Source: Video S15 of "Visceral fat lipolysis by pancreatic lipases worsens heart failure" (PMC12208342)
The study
The authors ask how enzymes leaking from an injured pancreas act on nearby visceral fat, and how this relates to heart failure. They work with patient data, mice and cultured cells.

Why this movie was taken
It belongs to a live-imaging set in which 3T3-L1 cells (a mouse line differentiated into adipocytes) are left untreated or exposed to PPLE, a porcine pancreatic extract with lipase and phospholipase activity (0.5 mg/mL in the methods), with or without an inhibitor. Here PPLE is given with orlistat, a lipase inhibitor. Green is LipidTOX Green, a neutral lipid stain marking lipid droplets. Magenta (purple in the paper) is TO-PRO-3, a dye that enters cells whose membrane has become permeable. Grey is bright field. One panel, channels merged; confocal microscope, 20x objective, one image every 3 min. The printed clock runs from 00:00 to 07:00 (hours:minutes). No scale bar.

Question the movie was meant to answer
When orlistat is present with the extract, what happens to the adipocytes' lipid droplets and to TO-PRO-3 uptake over 7 h?

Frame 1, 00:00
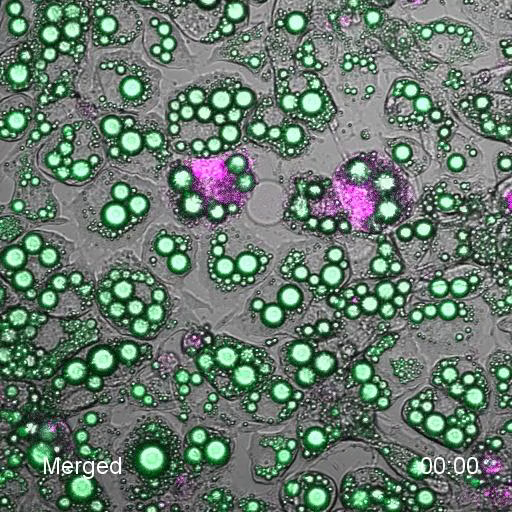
These are 3T3-L1 adipocytes, which store triglyceride in droplets, each a neutral lipid core under a phospholipid monolayer coated with proteins such as perilipin. Normally the cell's own lipases release fatty acids from them in a controlled way, and an intact plasma membrane keeps outside enzymes from the store. The extract threatens both: its phospholipases could damage the membrane, and its lipase could hydrolyse triglyceride into fatty acids that are toxic in excess. Orlistat covalently blocks the active-site serine of lipases but is not expected to block pancreatic phospholipase A2 directly, so this condition asks how much of the injury depends on lipase activity.

At the start, most cells keep their fat and their barrier. LipidTOX marks round, sharply bounded droplets, several large ones with many small ones per cell, typical of this multilocular line, and most cells exclude TO-PRO-3. Two large adipocytes near the centre are already permeable, with dye concentrated in a central area, probably over the nucleus, and spread through the cytoplasm, yet they still hold large droplets. Beside one lies a clear, lipid-free sphere, probably a membrane bleb. A few smaller bodies also take up dye. Whether these died in culture or from early exposure cannot be told from one frame.

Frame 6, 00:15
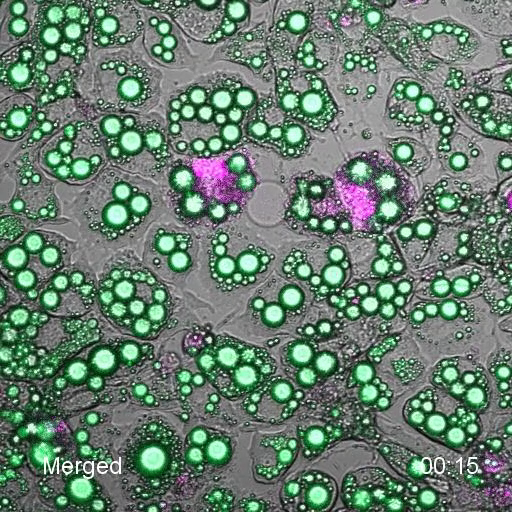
The adipocytes hold both their fat and their barrier through the first quarter hour. Droplets in the intact cells keep their size and sharp edges, with no visible shrinkage or fusion, while their LipidTOX signal rises steadily. The stain is probably still loading into the neutral lipid cores, so brightness is not yet a measure of how much triglyceride a droplet holds. No large adipocyte newly takes up TO-PRO-3. Neither triglyceride breakdown nor membrane injury has therefore reached a visible level.

The two permeable adipocytes are the more telling cells, because their membranes no longer keep out TO-PRO-3, yet their large droplets persist and the dye pattern barely changes, dimming only slightly. That would fit a blocked lipase, but equally an enzyme that has not yet arrived, cannot pass a gap that admits a small dye, or needs longer than 15 minutes to show its effect. The clear sphere beside one of them neither grows nor bursts, so if it is a bleb, it is a stable one.

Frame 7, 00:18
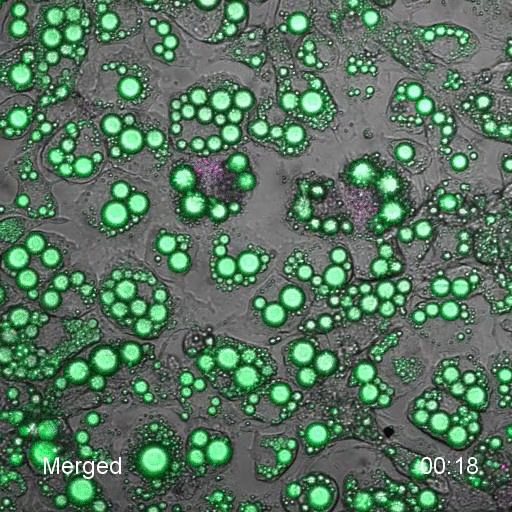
The culture's surroundings seem to have changed abruptly: within one 3-minute interval, both large permeable adipocytes and the smaller stained bodies lose most of their TO-PRO-3 signal. Resealed membranes would not clear dye already bound to nucleic acid so quickly, or in every dead cell at once. More likely a solution was added about now, probably the extract with its inhibitor, diluting or binding the dye. Pancreatic nucleases digesting its binding sites are another possibility. The bright field also darkens, dark debris appears between cells, and the clear sphere disappears, having burst or been swept away. The rounded, dye-filled envelope around the second permeable cell's large droplets goes too, so this cell has probably lost some of its contents as well as its stain.

If so, the first 15 minutes were probably a pre-treatment baseline. The intact adipocytes keep their sharp droplets and still exclude dye. The permeable cells also retain their fat, but three minutes is too short to judge protection, and TO-PRO-3 brightness cannot be compared directly across this step.

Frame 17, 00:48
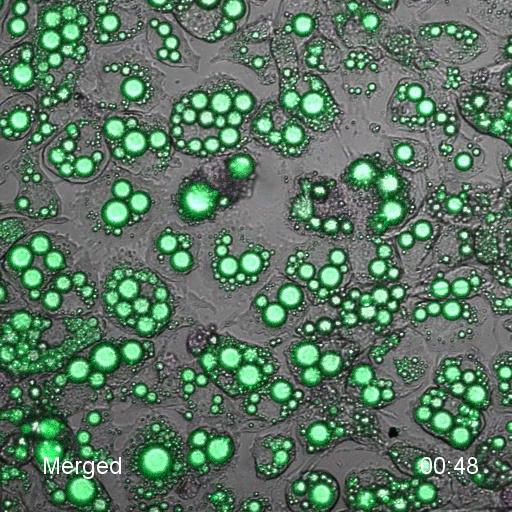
One of the two permeable adipocytes is losing control of its droplet surfaces: its droplets coalesce rather than dissolve. The pair on one side becomes a single larger droplet by 00:42, then the three main droplets opposite become one between 00:45 and 00:48. The second product is at least as large as its sources combined, so the triglyceride appears to be pooled rather than extensively hydrolysed, consistent with lipase inhibition. Probably the extract's phospholipases, and perhaps proteases, strip the phospholipid and perilipin coat that keeps droplets apart. Mechanical collapse of the dead cell could also contribute. The other permeable cell keeps its large droplets separate.

TO-PRO-3 finishes falling in both cells by about 00:24 and then stays close to the background level to 00:48. A loss that is complete within minutes and then flat fits dilution or binding of the dye at the probable addition; very fast nuclease digestion would look the same. The intact adipocytes keep their droplets and take up no visible dye, but that absence is now weaker proof of intact membranes.

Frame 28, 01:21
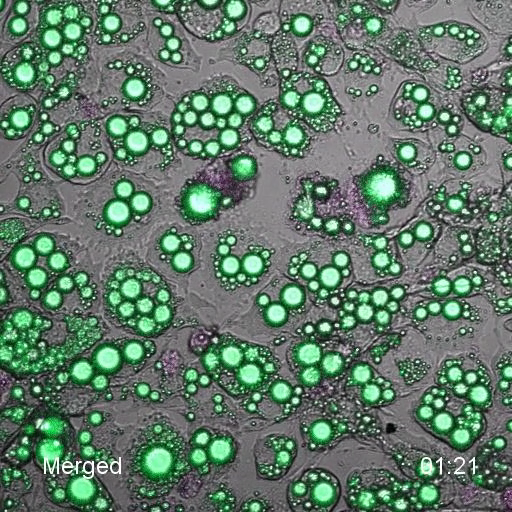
The second permeable adipocyte now loses droplet separation too. Its three large droplets become two by 00:51 and one by 01:00, and that droplet then persists to 01:21. It is at least as large as expected from pooling all three volumes, so the triglyceride is again merged without obvious bulk loss, as expected if orlistat is restraining lipase. The abrupt steps fit a weakened surface coat that lets touching droplets fuse and relax into a sphere. Phospholipase or protease attack remains a probable cause, but not a demonstrated one.

TO-PRO-3 signal returns in both dead cells, most clearly from about 01:00, and the cell-free background brightens in parallel. Lasting nuclease destruction of the binding sites should not reverse, so dilution followed by re-equilibration of the dye seems likelier. Faint dye patches also emerge elsewhere, mostly among lipid-poor cells, suggesting that some membranes are newly failing, although returning dye could also reveal earlier deaths. Most lipid-rich adipocytes still keep separate droplets and show no clear dye uptake.

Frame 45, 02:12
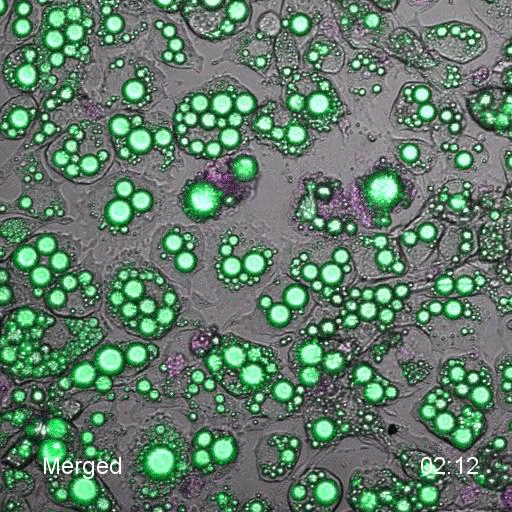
Most adipocytes keep both their triglyceride and their barrier through this interval. Nearly two hours after the probable addition, their droplets remain separate, sharp-edged and similar in size, with no clear TO-PRO-3 uptake. The two dead cells are the more stringent test, because their membranes already admit dye. Their merged droplets have now lasted more than an hour without obvious shrinkage, which fits continued lipase block by orlistat, although enzyme access is unproven. In the first, the two large droplets lie on opposite sides of the dye-filled centre, so they may survive simply because they do not touch.

TO-PRO-3 brightens in both dead cells and several smaller bodies until about 01:45 and then roughly levels off, while the cell-free background also gains signal. Binding sites thus remain available, and the shared rise further favours dye re-equilibration over nuclease loss. Faint patches also become clearer among lipid-poor cells. One lies within a newly distinct rounded outline, perhaps a cell swelling as its membrane fails. Injury thus appears limited rather than absent, and need not involve droplet breakdown.

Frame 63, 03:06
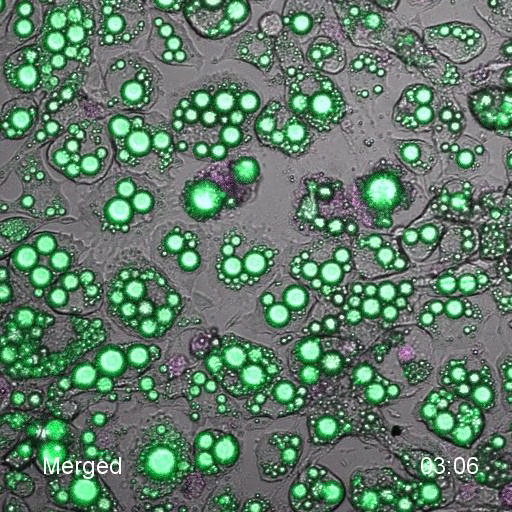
One lipid-poor cell is now clearly losing its barrier: the cell with the newly distinct rounded outline goes from a faint TO-PRO-3 haze to a compact, bright patch, plain by 02:48 and stronger at 03:06. The dye is probably binding DNA in its nucleus, and the compactness may mean the chromatin is condensing. Because TO-PRO-3 in the two older dead cells has levelled off and begun to fall, returning dye alone cannot explain this rise, so fresh membrane failure is likelier. Its cluster of small droplets persists, so injury here proceeds without obvious fat loss. Phospholipase or protease attack could cause it, as could unrelated culture death.

The lipid-rich adipocyte next to the first dead cell is changing as well: from about 02:24 to 02:48 its sharp outer margin blurs and its droplets loosen without fusing, while it still shows no clear dye uptake. It may be spreading or swelling under early, sublethal damage. The other lipid-rich adipocytes remain without clear dye uptake, and some shuffle their droplets slightly, consistent with live cells and intact droplet coats. The merged droplets in the dead cells have now lasted about two hours without visible shrinkage, strengthening the case for lipase block, though without an orlistat-free comparison here.

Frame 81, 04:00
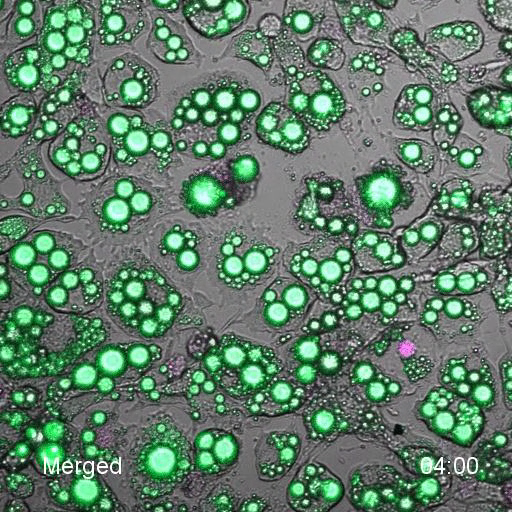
The lipid-poor cell is completing its barrier failure. TO-PRO-3 in its probable nucleus brightens slowly to about 03:30, then more steeply, and levels off by 03:51, either because binding approaches saturation or because loss now balances it. A rise lasting over an hour suggests a leak that widened gradually rather than sudden rupture. The stained body stays compact, and the rounded outline and small droplets persist, so the membrane fails without visible fat loss.

Meanwhile TO-PRO-3 fades in both older dead cells and in several smaller bodies. The cell-free background dims over the same hour, so much of this fade is probably shared by the whole field, from dye supply or imaging, and need not mean that the old cells are losing DNA. Against that general decline, the lipid-poor nucleus brightens, which confirms that its new uptake is local.

Both older dead cells keep their large merged droplets, and most lipid-rich adipocytes keep separate droplets without clear dye uptake. Triglyceride breakdown thus still appears restrained, as expected with orlistat, while membrane injury continues in isolated cells.

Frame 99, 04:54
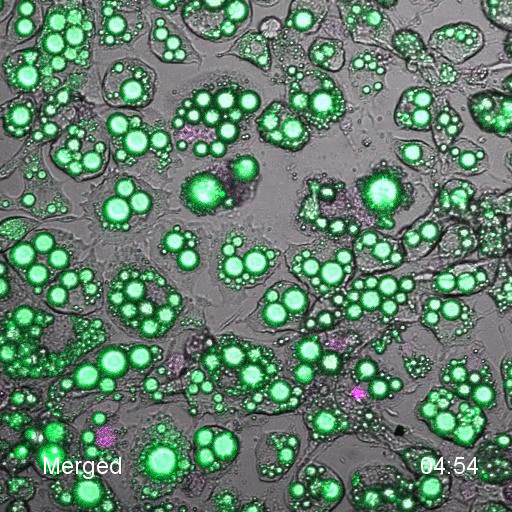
A lipid-rich adipocyte now clearly loses its barrier while keeping its fat. In the cell beside the first dead adipocyte, TO-PRO-3 emerges faintly from about 04:24-04:36 in a droplet-free area, probably the nucleus, and is plain at 04:54. Its many large droplets remain separate and similar in size, so membrane failure here occurs without visible triglyceride loss. Two other nucleus-like bodies also fill: a compact one among lipid-poor cells, mostly between 04:09 and 04:36, and one beside a group of small droplets, which brightens steadily through the interval.

The earlier lipid-poor cell does the reverse: its bright patch starts to dim by about 04:12, falls steeply from about 04:27 and is almost gone by 04:54, although its small droplets stay put. Because nearby cells are brightening, dye supply or general bleaching cannot explain this. Either DNase, from the pancreas or the cell itself, is digesting DNA in the leaky cell, or chromatin is escaping from it; this movie does not separate the two. TO-PRO-3 therefore marks death only transiently, and counting stained cells at one moment would underestimate injury.

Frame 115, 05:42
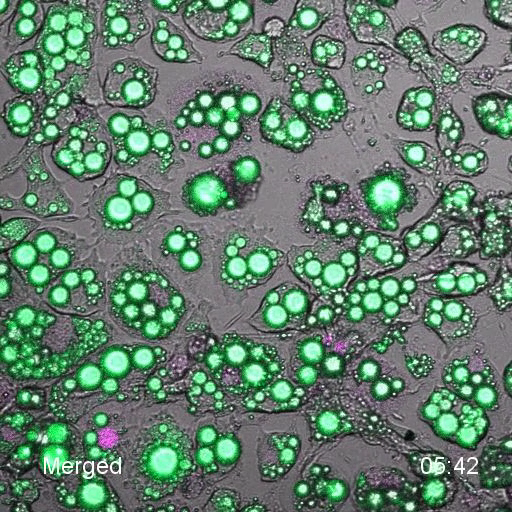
Dying cells now seem to lose their nuclear contents by release, not only by digestion in place. The compact nucleus-like body among the lipid-poor cells stays brightly TO-PRO-3-positive until 05:18, then by 05:27 gives way to a faint haze spreading around nearby droplets. The permeable lipid-rich adipocyte follows: its patch peaks near 05:18-05:24, then fades as haze reaches the cell's edge. The nuclear envelope has probably failed, letting chromatin, perhaps cut by nucleases or proteases, disperse.

Injury is also reaching more fat-laden cells. Faint dye now fills droplet-free, probably nuclear areas in several other adipocytes, although the cell-free background brightens a little too, so the faintest of these are uncertain. The nucleus beside the small droplets brightens strongly. In most of these cells the droplets stay separate and similar in size, even in the adipocyte whose nucleus has dispersed. One group at the edge of the field is an exception: as their probable nuclei begin to stain, their droplets lose LipidTOX signal, through lipid loss or because the rounding cells leave the focal plane. Elsewhere, membrane failure is spreading without visible triglyceride loss, consistent with orlistat restraining lipase but leaving phospholipase or protease damage possible.

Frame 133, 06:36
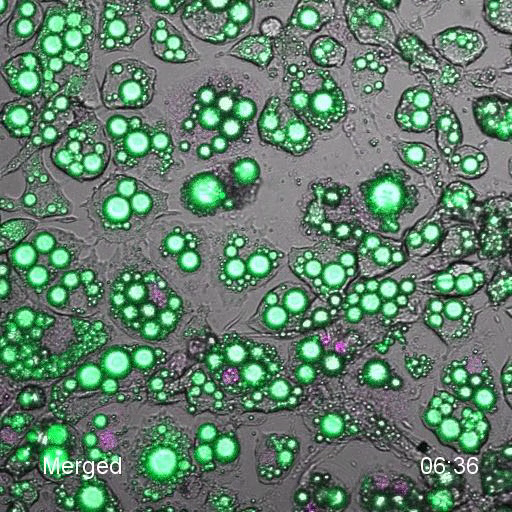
Droplet fusion now follows membrane failure in cells that died during the movie. In the haze left by the dispersed nucleus-like body, two neighbouring droplets merge into one between 06:06 and 06:09, and the larger product then persists. In the permeable lipid-rich adipocyte, a small droplet merges with its neighbour at 06:03 and a second pair merges at 06:33, while most of its droplets remain separate. Both cells repeat the order barrier loss, nuclear dispersal, fusion, as if enzymes gradually gain access and strip the droplet coat, probably by phospholipase or protease action. Triglyceride is again pooled without obvious loss, as expected if orlistat still blocks lipase.

The most brightly stained nucleus, beside a group of small droplets, holds its TO-PRO-3 until about 06:18, then fades sharply by 06:36, repeating the transient signal. Meanwhile dye concentrates in the probable nuclei of other fat-laden cells, so injury is still spreading, although many adipocytes keep separate droplets and show no clear uptake. In the cells at the edge of the field, LipidTOX continues to shrink to small bright cores within dark-rimmed droplets that remain visible in bright field; a loss of focus is plausible, but lipid loss cannot be excluded there.

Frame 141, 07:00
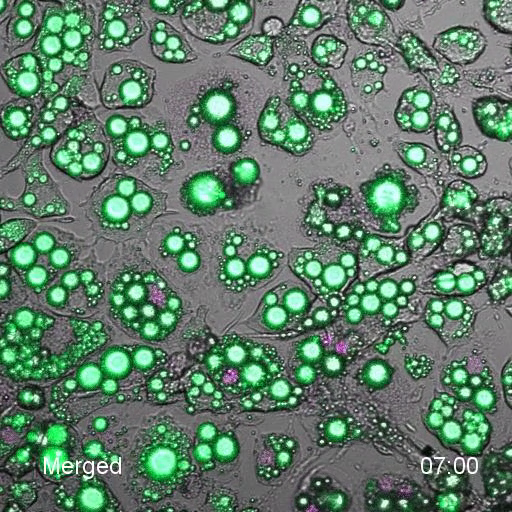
Coalescence runs nearly to completion in the lipid-rich adipocyte that lost its barrier near 04:36. Having fused only two pairs by 06:36, it merges most of its remaining droplets between 06:39 and 06:48, leaving two large ones and a few small ones; one of the small ones then joins a large droplet at 07:00. First fusions about an hour and a half after dye entry, then collapse within minutes, suggest droplet coats that weaken slowly until contacts fail in quick succession. The products account for the volume of their sources, so triglyceride is again pooled without obvious loss.

The fading nucleus beside the small droplets loses its remaining compact TO-PRO-3 signal by about 06:48, and two adjacent droplets become one between 06:45 and 06:54, repeating the sequence. Other stained nuclei persist. The droplets at the edge of the field keep losing LipidTOX signal, with the same doubt between lipid loss and focus.

By 7 h, many adipocytes still keep separate droplets without clear dye uptake. Orlistat thus accompanies preserved fat stores in most of the field but not complete protection from membrane failure; residual phospholipase or protease activity probably contributes. This movie alone cannot show how much injury orlistat prevented.

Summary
Adipocytes hold triglyceride in coated droplets behind a plasma membrane; the extract can attack membrane, coat and fat, while orlistat blocks lipase. Two adipocytes were already permeable at 00:00. An abrupt change at 00:15–00:18 probably marks addition of the extract. The dead cells' droplets then fused, by 00:48 in one and 01:00 in the other, and the merged droplets persisted to 07:00 without shrinking. A lipid-poor cell lost its barrier from about 02:48, and a lipid-rich adipocyte's nucleus stained from about 04:36, with more fat-laden cells following. In several of these cells TO-PRO-3 peaked, then faded or dispersed. The lipid-rich adipocyte's droplets began to fuse at 06:03 and mostly collapsed into a few at 06:42–06:48. Membrane failure therefore preceded droplet fusion, and fat was mostly pooled rather than visibly consumed, consistent with lipase inhibition. Phospholipase or protease probably caused the remaining damage, but no frame identifies the enzyme. Many adipocytes kept separate droplets and showed no clear dye uptake at 07:00.

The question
Most adipocytes keep bright, separate droplets for 7 h: strongly LipidTOX-positive area is about 36% of the field just after the addition and 36% at 07:00. New TO-PRO-3 uptake is limited and gradual (03:06, 04:54, 07:00), and its fading means a single frame undercounts dead cells. The companion movies make this a comparison. With extract alone, LipidTOX area peaks near 18% at 03:00 and falls to about 6% at 07:00, while TO-PRO-3 area climbs to about 5% of the field; here it stays below 0.4% after the addition. Untreated cells show almost no TO-PRO-3 and keep their fat. Orlistat thus accompanies strong, incomplete protection. Limits: these are single fields with separate display scaling, and LipidTOX keeps loading (it rises in untreated cells too), so brightness does not measure triglyceride. In one group of cells at the edge of the field, LipidTOX area falls about fivefold after 04:00 as some nuclei stain, from lipid loss or a focus change.

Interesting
1. Orlistat seems to stop the process at one step. With extract alone, nuclei in two adipocytes followed closely stain briefly and vanish and their droplets deform or fuse, as here; but their droplets then lose LipidTOX, become strongly TO-PRO-3-positive and crumble. No droplet here visibly does so. Dye may be binding hydrolysis products, so TO-PRO-3 area would report lipolysis as well as permeability. The difference is clear, the chemistry a guess. Test by adding TO-PRO-3 to fatty acid emulsions and measuring fatty acid release in parallel.

2. Nuclear staining is transient: nuclei stain, then fade or spread into haze (04:12–06:48), and the same happens without orlistat. Nucleases may be dismantling chromatin; DNase I degrades DNA–histone meshes in vitro (PMC9959986). The fading in newly stained nuclei is clear, because neighbours brighten meanwhile; the older dead cells' slow fade partly follows a field-wide drift. Test with a DNase inhibitor or heat-inactivated extract, and a histone-GFP reporter.

3. Droplet fusion lags barrier loss, by about an hour and a half in the lipid-rich adipocyte, then finishes within minutes. Slow loss of perilipin or phospholipid could bring the coats to a threshold; in other cells, less phosphatidylcholine synthesis enlarges droplets without changing total neutral lipid (PMC4293825). I am confident of the order, less so of the mechanism. Test with fluorescent perilipin-1, and phospholipase A2 or protease inhibitors added to orlistat. Rounding of some dye-excluding adipocytes here is not evidence of protease action, since untreated cells also retract.

